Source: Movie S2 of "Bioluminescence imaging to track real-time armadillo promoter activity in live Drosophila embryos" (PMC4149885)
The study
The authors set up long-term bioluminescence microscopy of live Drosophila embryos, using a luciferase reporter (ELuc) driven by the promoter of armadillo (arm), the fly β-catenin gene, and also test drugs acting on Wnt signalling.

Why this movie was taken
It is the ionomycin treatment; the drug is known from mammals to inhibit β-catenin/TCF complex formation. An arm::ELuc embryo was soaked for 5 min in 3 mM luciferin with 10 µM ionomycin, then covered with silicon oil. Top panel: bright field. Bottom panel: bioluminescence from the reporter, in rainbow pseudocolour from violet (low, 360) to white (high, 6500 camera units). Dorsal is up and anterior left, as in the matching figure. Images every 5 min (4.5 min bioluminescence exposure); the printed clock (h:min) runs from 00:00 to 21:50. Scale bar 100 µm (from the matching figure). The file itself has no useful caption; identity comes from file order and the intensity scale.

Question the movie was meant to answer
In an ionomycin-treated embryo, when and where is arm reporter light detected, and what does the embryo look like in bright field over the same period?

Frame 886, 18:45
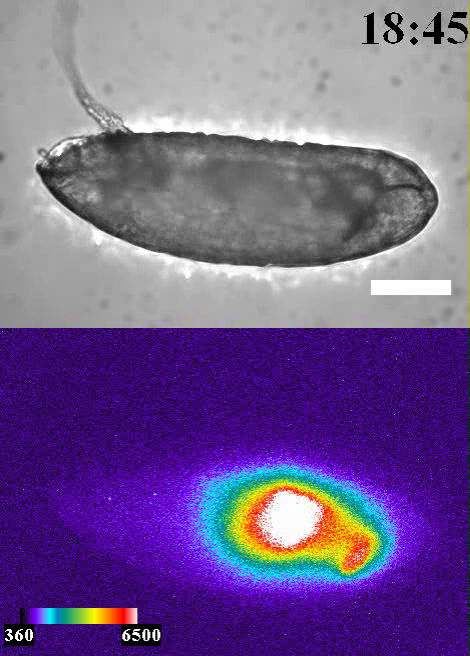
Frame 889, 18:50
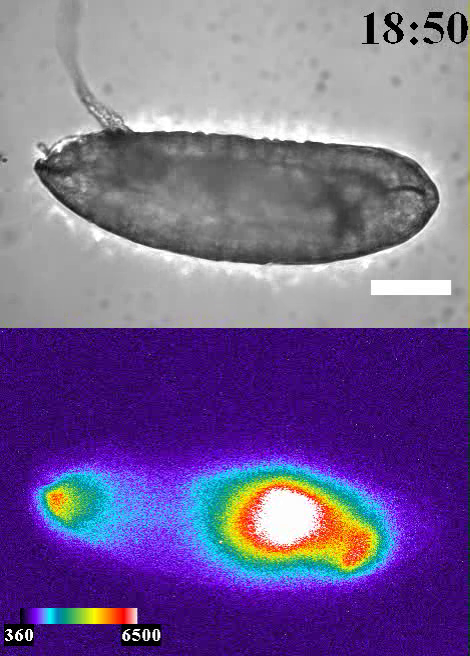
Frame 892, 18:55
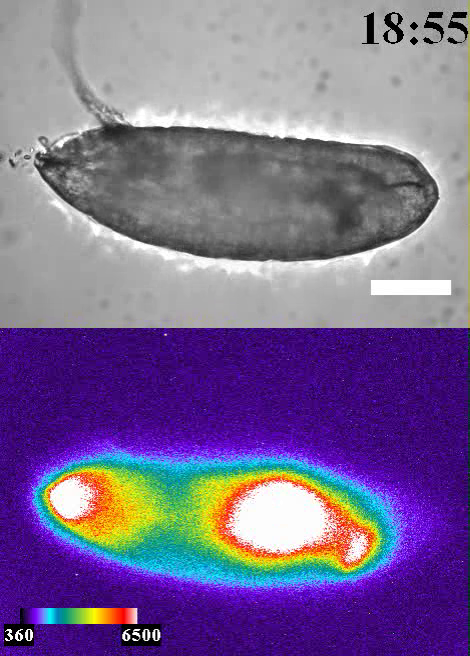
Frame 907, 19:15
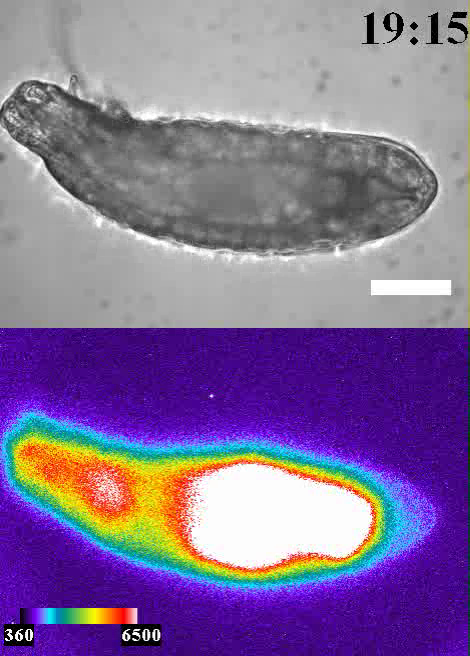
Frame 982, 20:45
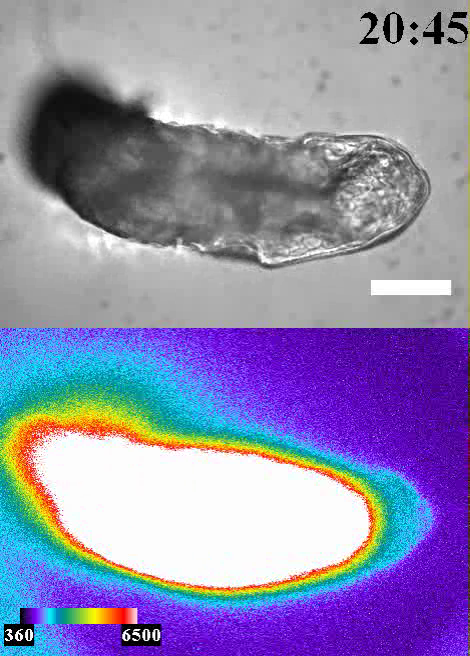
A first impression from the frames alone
Light keeps rising body-wide after shell opening although the soaking solution was replaced by oil. Seen: between 18:55 and 20:45 the saturated area grows from two separate sources to nearly the whole body. Background: the embryo had only a 5 min luciferin soak before oil. Inference: much ELuc activity before hatching may have been supply-limited, and movement then mixed internal luciferin or improved oxygen delivery. Focus changes and saturation also contribute. If this holds, late pre-hatching intensities underestimate ELuc content and cannot be compared directly as promoter activity between drug treatments.

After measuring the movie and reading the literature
Reporter glow surges as the eggshell opens
Just before hatching, a light-making reporter flares in the head and then brightens further back within minutes in all three hatching fly embryos filmed, which suggests, though no test here proves it, that the glow had been held back by access to its fuel or oxygen and is not a simple measure of gene activity.

A fly embryo carrying an armadillo-driven luciferase glows only if it has enzyme, luciferin and oxygen. No movie here measures luciferin, oxygen or mRNA, so which one changes at hatching cannot be tested; what follows separates what is seen from what is inferred.

The observation holds. In the ionomycin embryo light was roughly flat for half an hour. Between 18:40 and 19:05 the head rose from background (4) to 2,814 units, the thorax from 158 to 3,469, and total light at least threefold. The thorax was unclipped and the background constant. After a near-plateau, a second rise at 20:00-20:40 came with strong struggling and a climbing background, so optics may explain much of it.

The head flare is seen in 3 of 3 hatching embryos: this one and both untreated embryos of Movie S1, at 17:00 and 19:15. The prolonged body-wide rise is seen in one embryo only, because controls leave quickly. The BIO egg, which never hatched, had no late surge. In all three hatching embryos the first lit frame was the first with a change at the shell tip, judged by eye: clear in two, subtle in one. Body light fell and then rebounded around the flare in two of three.

These facts fit a supply limit better than a promoter that makes protein in 5-15 min at different ages. My preferred version, luciferin trapped under the chorion entering at the head, is an inference at about 45%. Oxygen is a strong rival: reoxygenation quadruples luciferase light in 5 min in cultured cells. Movement, the first reader's mechanism, is weakened but not excluded. One control moved for over an hour without a flare, yet in the ionomycin embryo motion rose close to onset.

Evidence against my reading should be weighed. The ionomycin embryo did not dim just before its flare. It did dim and recover hours earlier with no visible breach. Only one embryo shows fluid outside the tip. Both control heads were faintly lit beforehand. The BIO egg's light did not spread as a simple wave.

The paper reports the head signal as arm expression just before hatching (Figs 1, 5; ROI values in Figs 2, 7). It does not describe the later rise, the rebound or supply limits, though it admits lacking a normalising reporter. Supply-limited luciferase light is known; this is a likely new case. Practically, stage 17 head values sit on a steep ramp and should be compared between treatments with caution. Puncturing the shell with and without luciferin or extra oxygen, beside a constitutive luciferase, would decide.

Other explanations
1. Oxygen rises at shell breach (about 25%). For: reoxygenation quadruples luciferase light in 5 min in cultured cells (PMC3723249); timing fits as well as luciferin entry does. Against: head rises are about 14-fold in both controls and from undetectable in the ionomycin embryo; dark branches that may be gas-filled tracheae appear hours earlier, but I could not identify them surely. Not excluded.
2. Real arm induction in the head (authors' reading; about 12%). For: 3 of 3 embryos, promoterless control reported dark (data not shown). Against: needs transcription and translation in about 5-15 min, locked to hatching. No mRNA or second reporter, so untested.
3. Movement mixing internal luciferin (first reader; about 10%). For: motion more than doubled within one 10-min step of onset in the ionomycin embryo. Against: the one control measured (lateral) moved for over an hour at 12-18 with only faint head light, and its motion rose (13.9 -> 20.4) after its flare had begun. The dorsal control was not measured. Frame difference is not normalised for contrast, so values cannot be compared between movies.
4. Focus, scatter, clipping or position as main cause of onset (about 8%). Against: background stayed at 727, unclipped boxes and total rose, and bright field changed little between 885 and 887. After 20:00 these are probably large contributors. They may also explain the earlier dips.

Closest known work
Nearest opened: PMC4149885 (source). Same head flare, in the same embryos, read as promoter activity.
Nearest for the mechanism, opened (passages): PMC3723249. Oxygen supply, not enzyme amount, sets luciferase light and acts within 5 min; tumour cells and mice.
PMC10721803, opened (passages): in flies, luciferin permeability and oral intake affect the light; adults, no hatching.
PMC2848861, opened (passages): ELuc stability; constraint only.
PMC4736026, opened (passages): tracheal gas filling precedes hatching; bears on the oxygen rival.
PMC4161938, abstract only: D-luciferin transport can limit cellular light.
Left as new: the timing link between shell-tip change and the flare (3 embryos, by eye), the prior fall and rebound (2 of 3), and the body-wide rise after opening (1 embryo). Ten searches of open PMC titles and abstracts found no account at Drosophila hatching; that is a limited search.

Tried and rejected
- Display clipping as the whole effect: rejected; unclipped boxes rise.
- Background change at onset: rejected; 727 before and after. Later steps kept as a caution.
- Movement as sole trigger: weakened by one control, not excluded.
- Tracheal gas filling as trigger: tracheae not surely identified, so inconclusive.
- Simple head-to-tail luciferin wave in the BIO egg: only partly supported; front static at first and posterior pole lit early.
- Body light always falling before the flare: rejected; 2 of 3 only.
- A check gave no printout; S1 and S3 were re-measured in checks.
- Frames repeat within each 5-min image; only distinct clock times were used.
- Not possible: photon totals from clipped, compressed pseudocolour; blinded scoring of tip change; any causal test.

